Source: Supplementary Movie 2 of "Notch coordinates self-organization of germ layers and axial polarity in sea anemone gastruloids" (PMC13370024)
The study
The authors dissociate mid-gastrula embryos of the sea anemone Nematostella vectensis into single cells, let the cells reaggregate into "gastruloids", which can develop into polyps, and study how germ layers and the body axis are re-established.

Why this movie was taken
It is part of the basic description of how cells of different germ layers behave in untreated gastruloids. The cells come from embryos of the SnailA::mCherry transgenic line; mCherry (red) marks mesodermal cells, which form the inner cell layer of the gastrula before dissociation. SiR-actin (cyan) labels actin and is used as a counterstain for all cells. Single panel. The gastruloid floats freely in medium in a well and is filmed by light-sheet microscopy, so it may turn or drift. The printed clock gives hours post aggregation (hpa), from 4.50 to 21.75 hpa; frames appear to be about 15 min apart. The scale bar label is small and appears to read 93 µm.

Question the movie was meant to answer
Where are the mesodermal cells in the gastruloid, and does their arrangement change over time?

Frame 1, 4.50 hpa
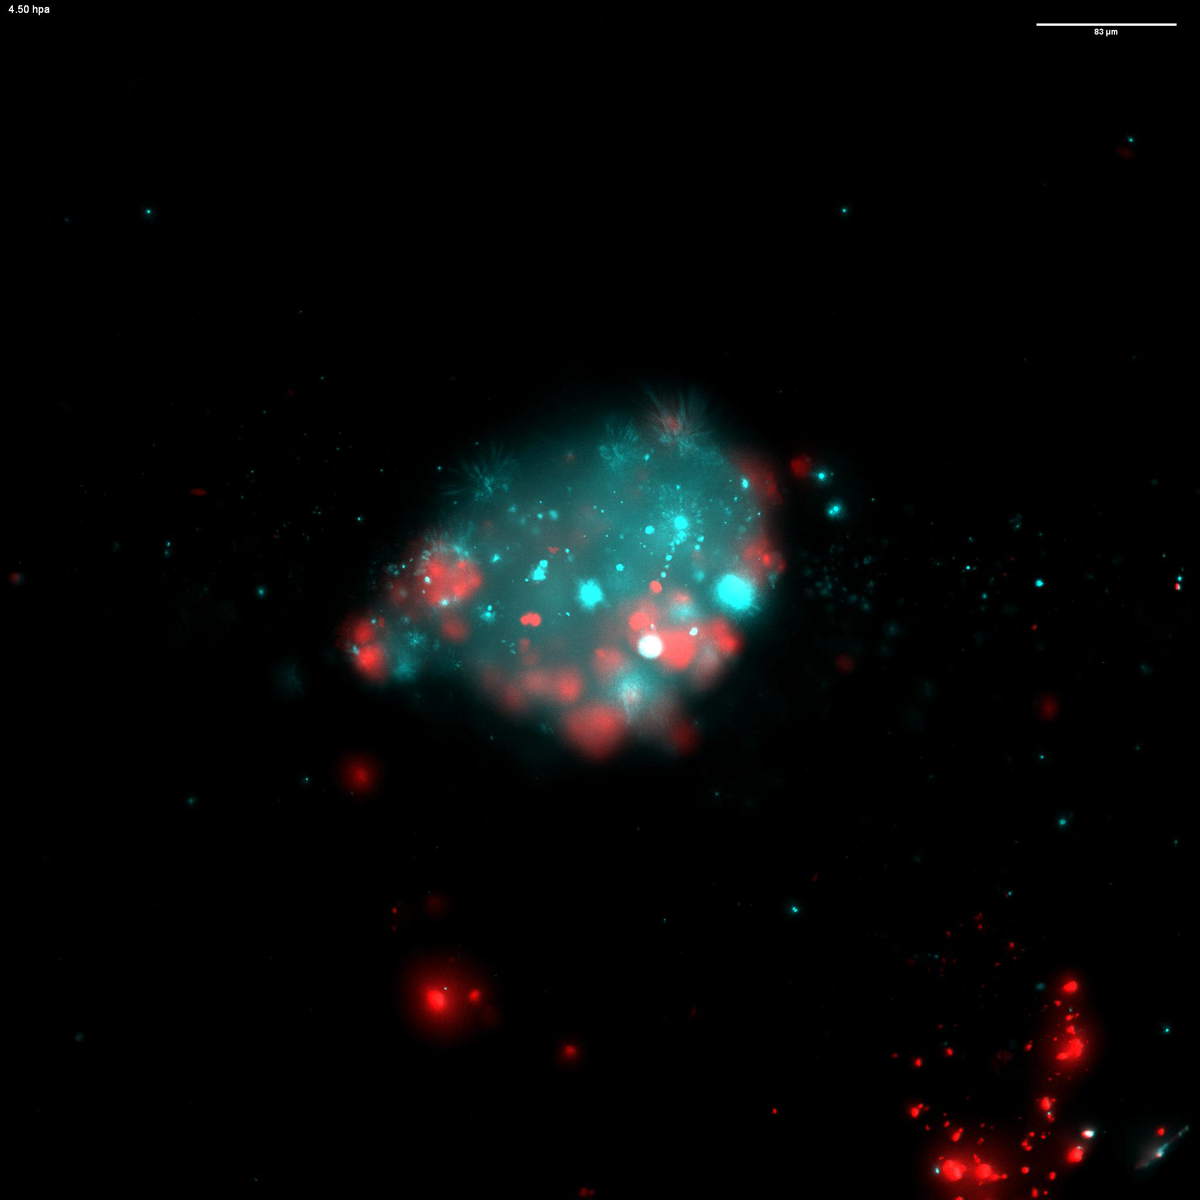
This gastruloid is a ball of dissociated *Nematostella* gastrula cells that must rebuild two layers from a mixture. In the intact gastrula, an outer ectodermal epithelium encloses the inner layer, where SnailA is expressed. Dissociation erases those positions, but the cells keep at least part of their identity, and stable mCherry shows where a cell came from even if its SnailA expression later changes. In earlier work on *Nematostella* aggregates, ectodermal cells formed an epithelium outside and inner-layer cells ended up inside, probably through differences in adhesion and motility. The movie tests where the mesodermal cells go.

At 4.5 hpa the cells already cohere into one irregular mass, roughly 260–280 µm long, but the layers are not restored. Mesodermal cells sit in clumps at or near the surface, many bulging from the margin. They are concentrated along one flank and at the tapered end, while most of the opposite side is mCherry-negative, probably largely ectoderm. The clumping could reflect early sorting by like-to-like adhesion, or incomplete dissociation; one frame cannot separate these. Some surface cells carry radiating actin-rich processes, possibly filopodia or microvilli, which suggests active exploration or incomplete epithelial organisation. The mCherry-positive bodies lying outside are probably unincorporated or dying cells and fragments.

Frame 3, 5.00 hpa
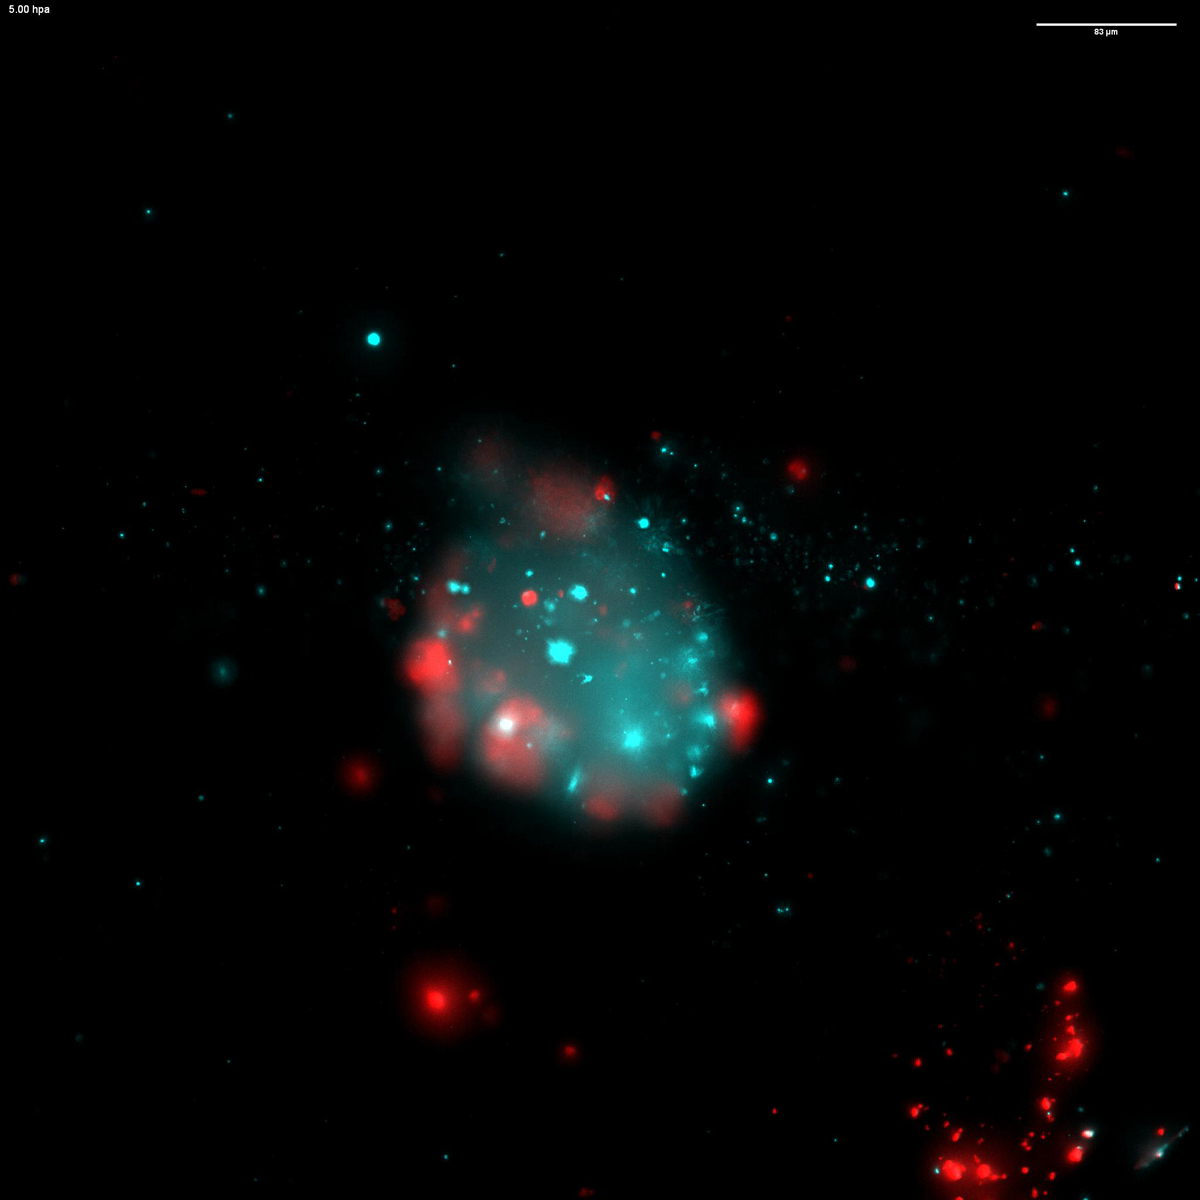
The gastruloid mainly turned as a unit over this half hour, so most of the apparent rearrangement of the mesoderm is a change of viewpoint. The actin-bright bodies and the mCherry-rich clump beside one of them keep roughly their relative positions, while the body with its marginal clumps swings around by roughly 85°, mostly after 4.75 hpa; the settled debris outside stays put. Some of the actin-bright bodies turn less than this relative to each other, so part of the movement is probably a tilt. Drift or beating cilia on the ectodermal cells could drive the turn; cilia are not resolved here.

The mesodermal cells have not moved inside: clumps still occupy the surface or bulge from the margin, separated by mCherry-negative tissue. This cohesion suggests that contacts among cells already hold the clumps in place. The outline looks somewhat rounder, with the tapered end now a blurred lobe, which fits early compaction under surface tension but could also be tilt. Likewise, the radiating actin processes are less obvious, perhaps because the surface bearing them has turned away, so their loss cannot be inferred.

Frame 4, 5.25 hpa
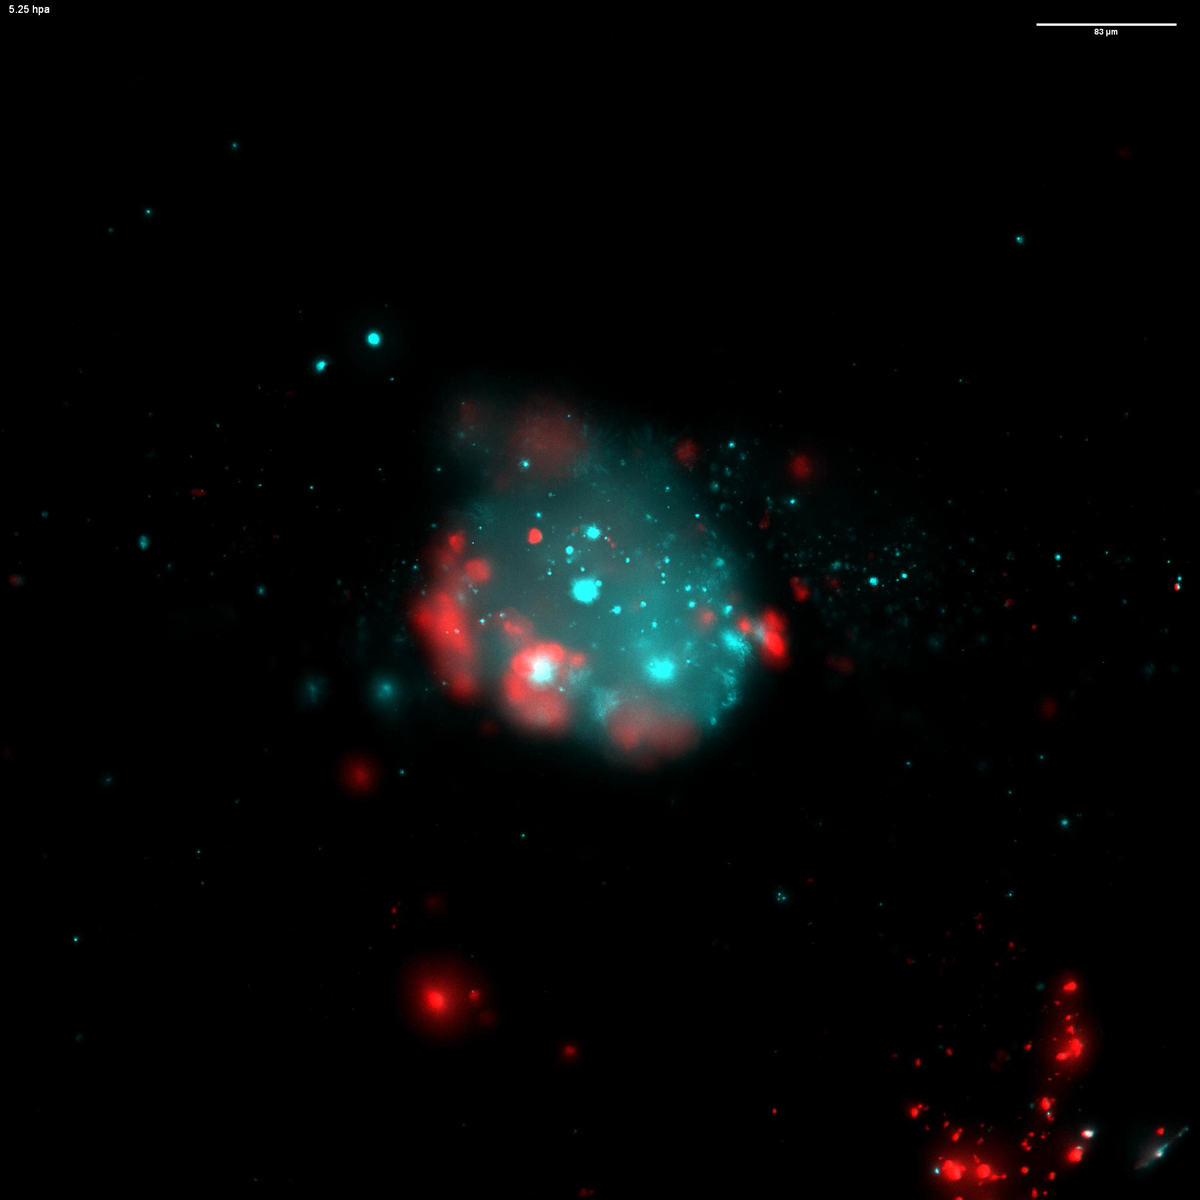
The gastruloid mostly moved as one body again: it drifted roughly 40 µm and turned only slightly, by less than 10°. The large actin-bright bodies and the main mesodermal clumps nearly kept their spacing, so these cells are held in a cohesive tissue rather than migrating individually.

The mesoderm is still peripheral, with no sign of internalisation. Along one flank its separate patches now read as a nearly continuous band, and two neighbouring clumps at the adjacent margin appear joined. This could be early merging through like-to-like adhesion, but sharper focus or a small tilt could also make patches look brighter and closer. The clump on the opposite flank now resolves into several cells or fragments, still protruding.

The mesoderm-bearing lobe remains distinct and the outline is angular, so any compaction has not yet rounded the body, although its projected area is about 10% smaller than at 4.5 hpa. Fine actin processes are visible at the margin beside this lobe, so surface remodelling is probably incomplete.

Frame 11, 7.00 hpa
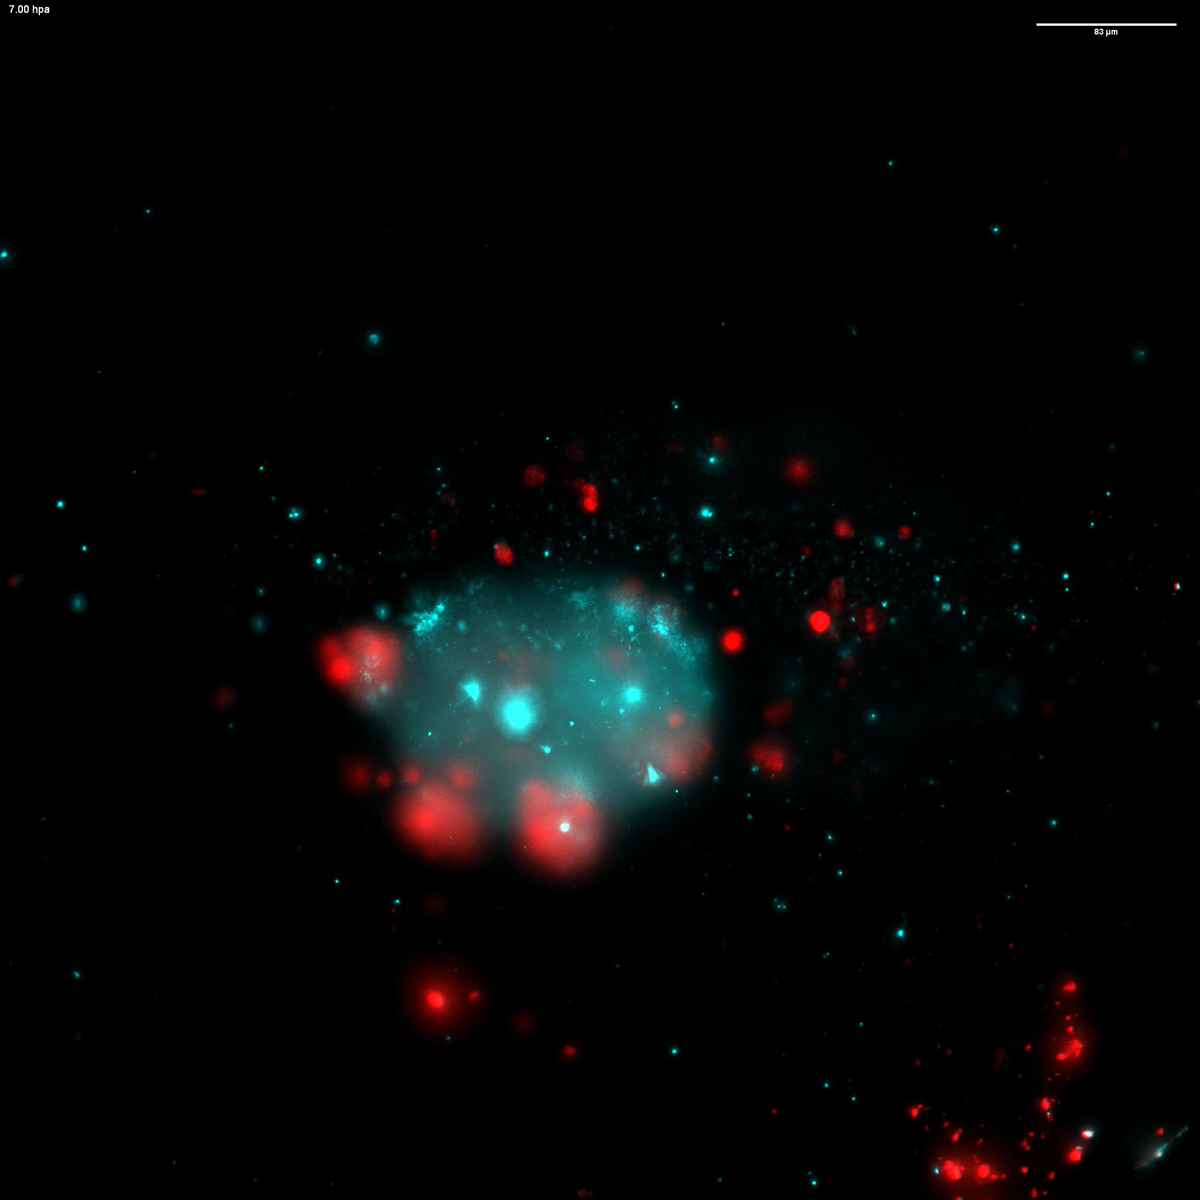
The mesodermal cells are consolidating into compact groups, still without moving inside. The near-continuous flank band shortens and thickens into a rounded clump by about 6 to 6.5 hpa, while the body keeps a similar orientation, so turning alone does not explain it and the earlier suggestion of merging gains support. By 7.00 hpa several blunt mesodermal lobes project from the mCherry-negative tissue, the two largest side by side. Strong adhesion among like cells and cortical tension would round clumps this way, while weak adhesion to the neighbouring tissue would leave them protruding.

The gastruloid also drifts and turns roughly 45°, mostly after 6.5 hpa, which carries the lobe at the tapered end to the side. Its mCherry-negative body looks more oval, probably partly through compaction and partly tilt. Radiating actin processes beside that lobe travel with it, marking a persistent patch of surface cells. The small protruding clump opposite the flank band leaves the margin after 6.5 hpa; it was probably shed, as a round mCherry-positive body now lies just outside.

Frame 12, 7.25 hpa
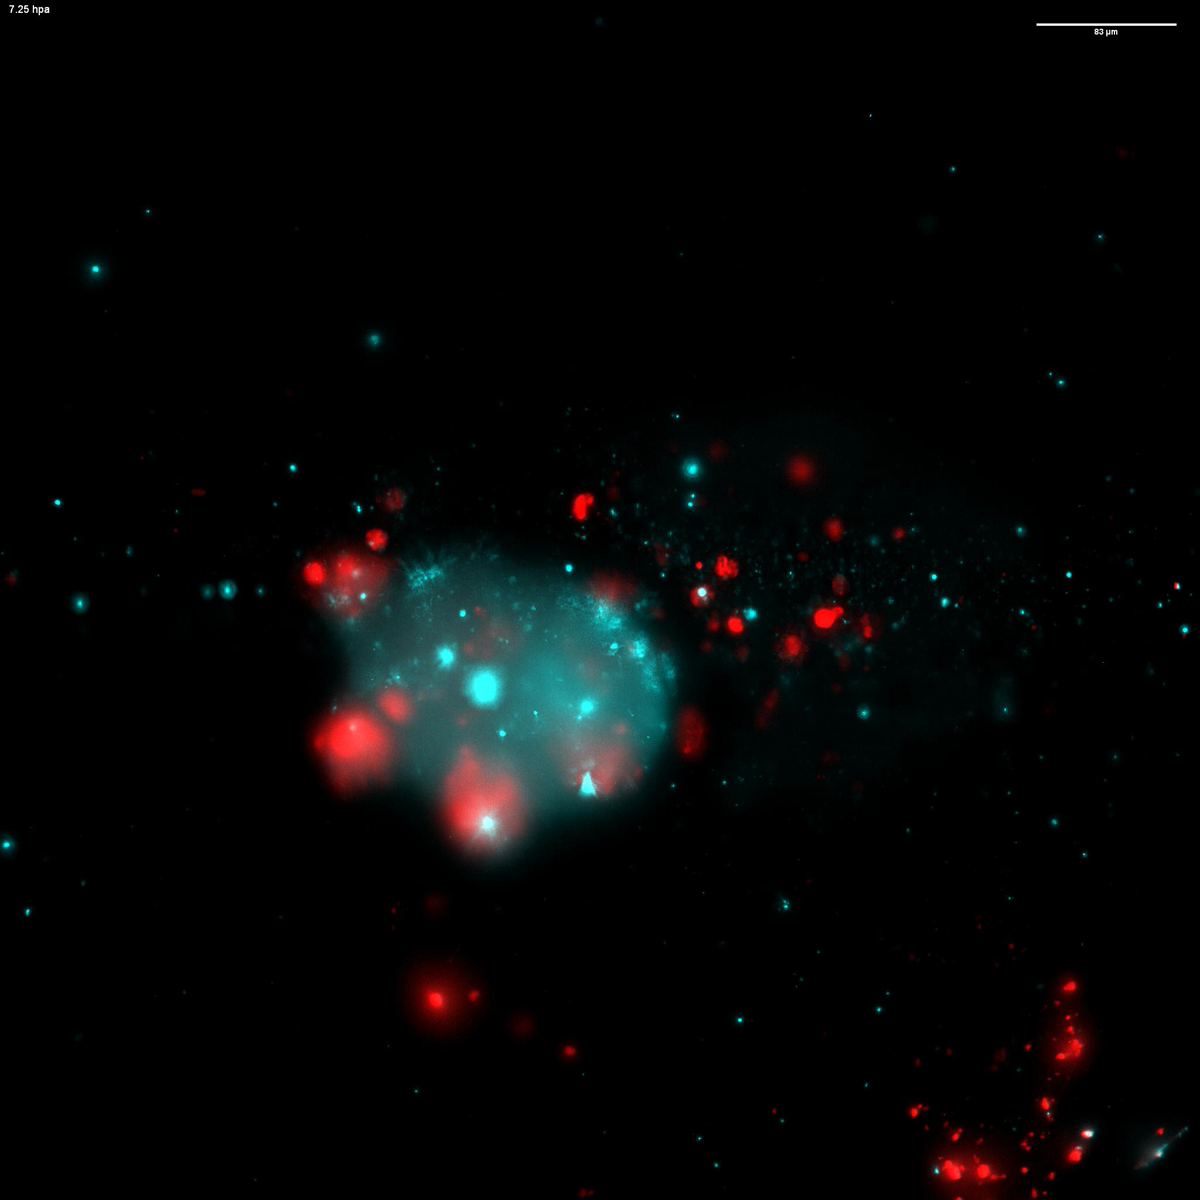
The gastruloid still moves mainly as one cohesive tissue. The actin-bright bodies and most mesodermal lobes swing together by about 20° while the body drifts roughly 25 µm, so most of their displacement does not represent sorting.

The mesodermal cells remain in separate lobes at the margin, with no clear internalisation. The two largest lobes have moved slightly farther apart, one of them turning a little more than the rest of the body, so they have not merged. Its neighbour now looks longer, with a wedge of mCherry-positive tissue reaching into the body and an actin-rich focus with short radiating processes near its tip. This could mean a broader contact with the mCherry-negative cells, perhaps early embedding, but a tilt could also stretch the lobe into view.

The mCherry-negative tissue draws out toward the lobes, with a concave edge between two of them, so its surface is not yet smooth. Its projected area is nonetheless about 20% smaller than at 4.5 hpa, which favours gradual compaction, loss of cells or both. Fine surface processes persist and travel with the same patches of cells.

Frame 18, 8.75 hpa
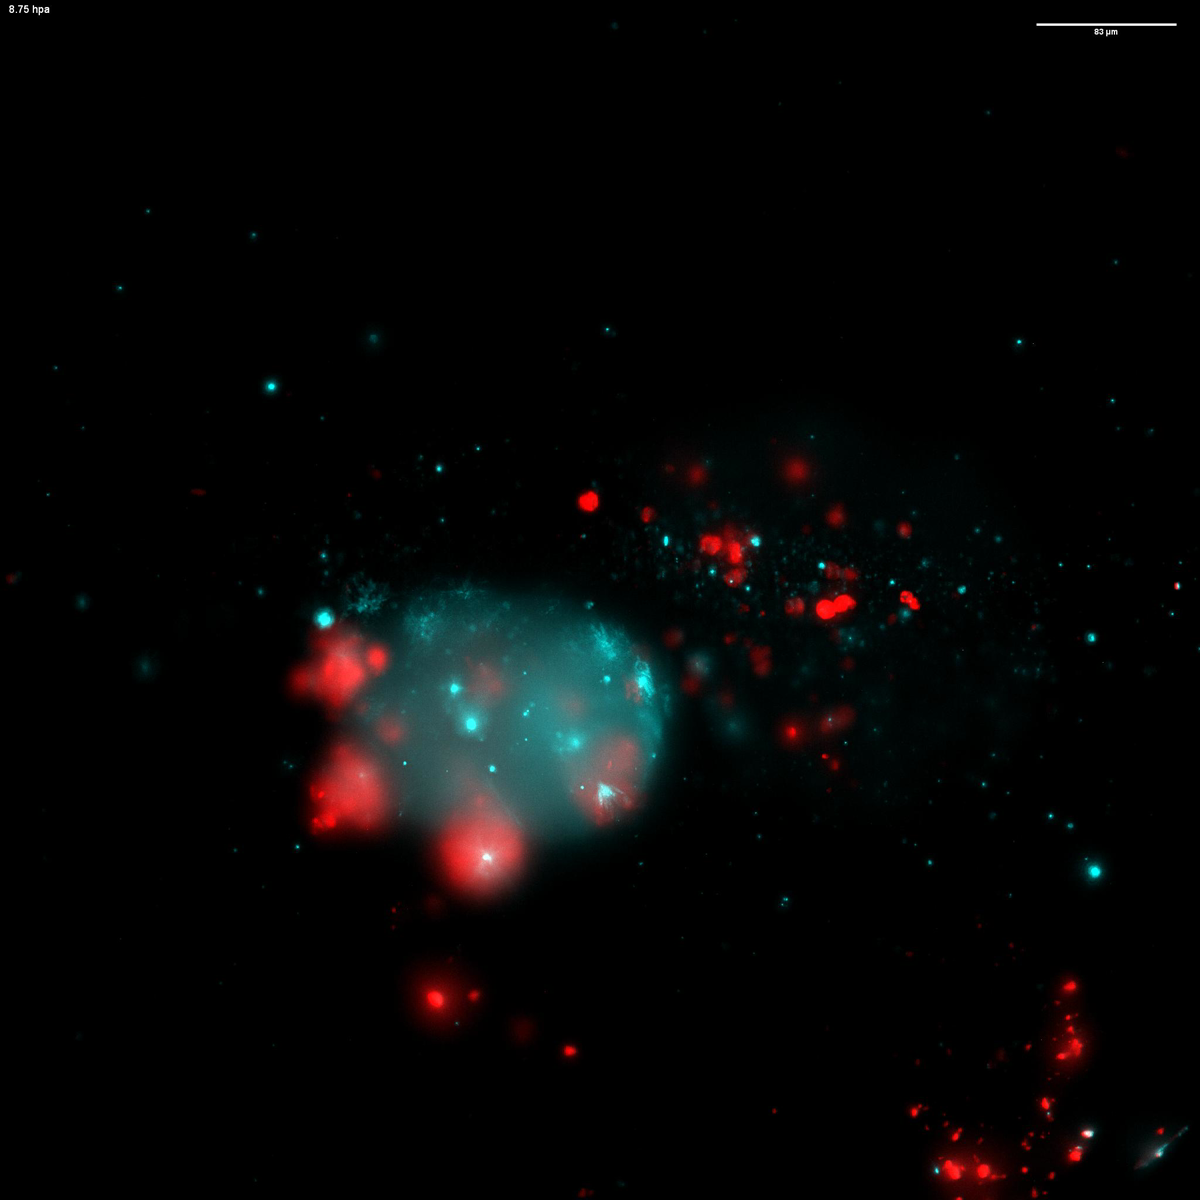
The mesodermal cells are still gathering into rounded, outward-bulging clusters, with no convincing movement inside. The wedge that reached into the body at 7.25 hpa is gone by about 7.5 to 7.75 hpa, and that cluster now protrudes as a ball with its actin focus still attached. This weakens the earlier suggestion of embedding. The loose cluster beside the patch of fine surface processes also becomes more compact, and its outlying cells are no longer separate, perhaps incorporated or shed.

That cluster shifts about 25 µm toward its neighbour, closing much of the gap between them, while the spacing to the third cluster barely changes. Since the body hardly turns in plane, local tissue rearrangement is plausible, though tilt could contribute.

The mCherry-negative tissue becomes a smoother, more convex oval, adding to the case for compaction. Probably each population minimises its own surface while adhering weakly to the other. Faint mCherry within the outline could lie on the near or far surface. The patch with radiating actin fades and returns, probably with depth.

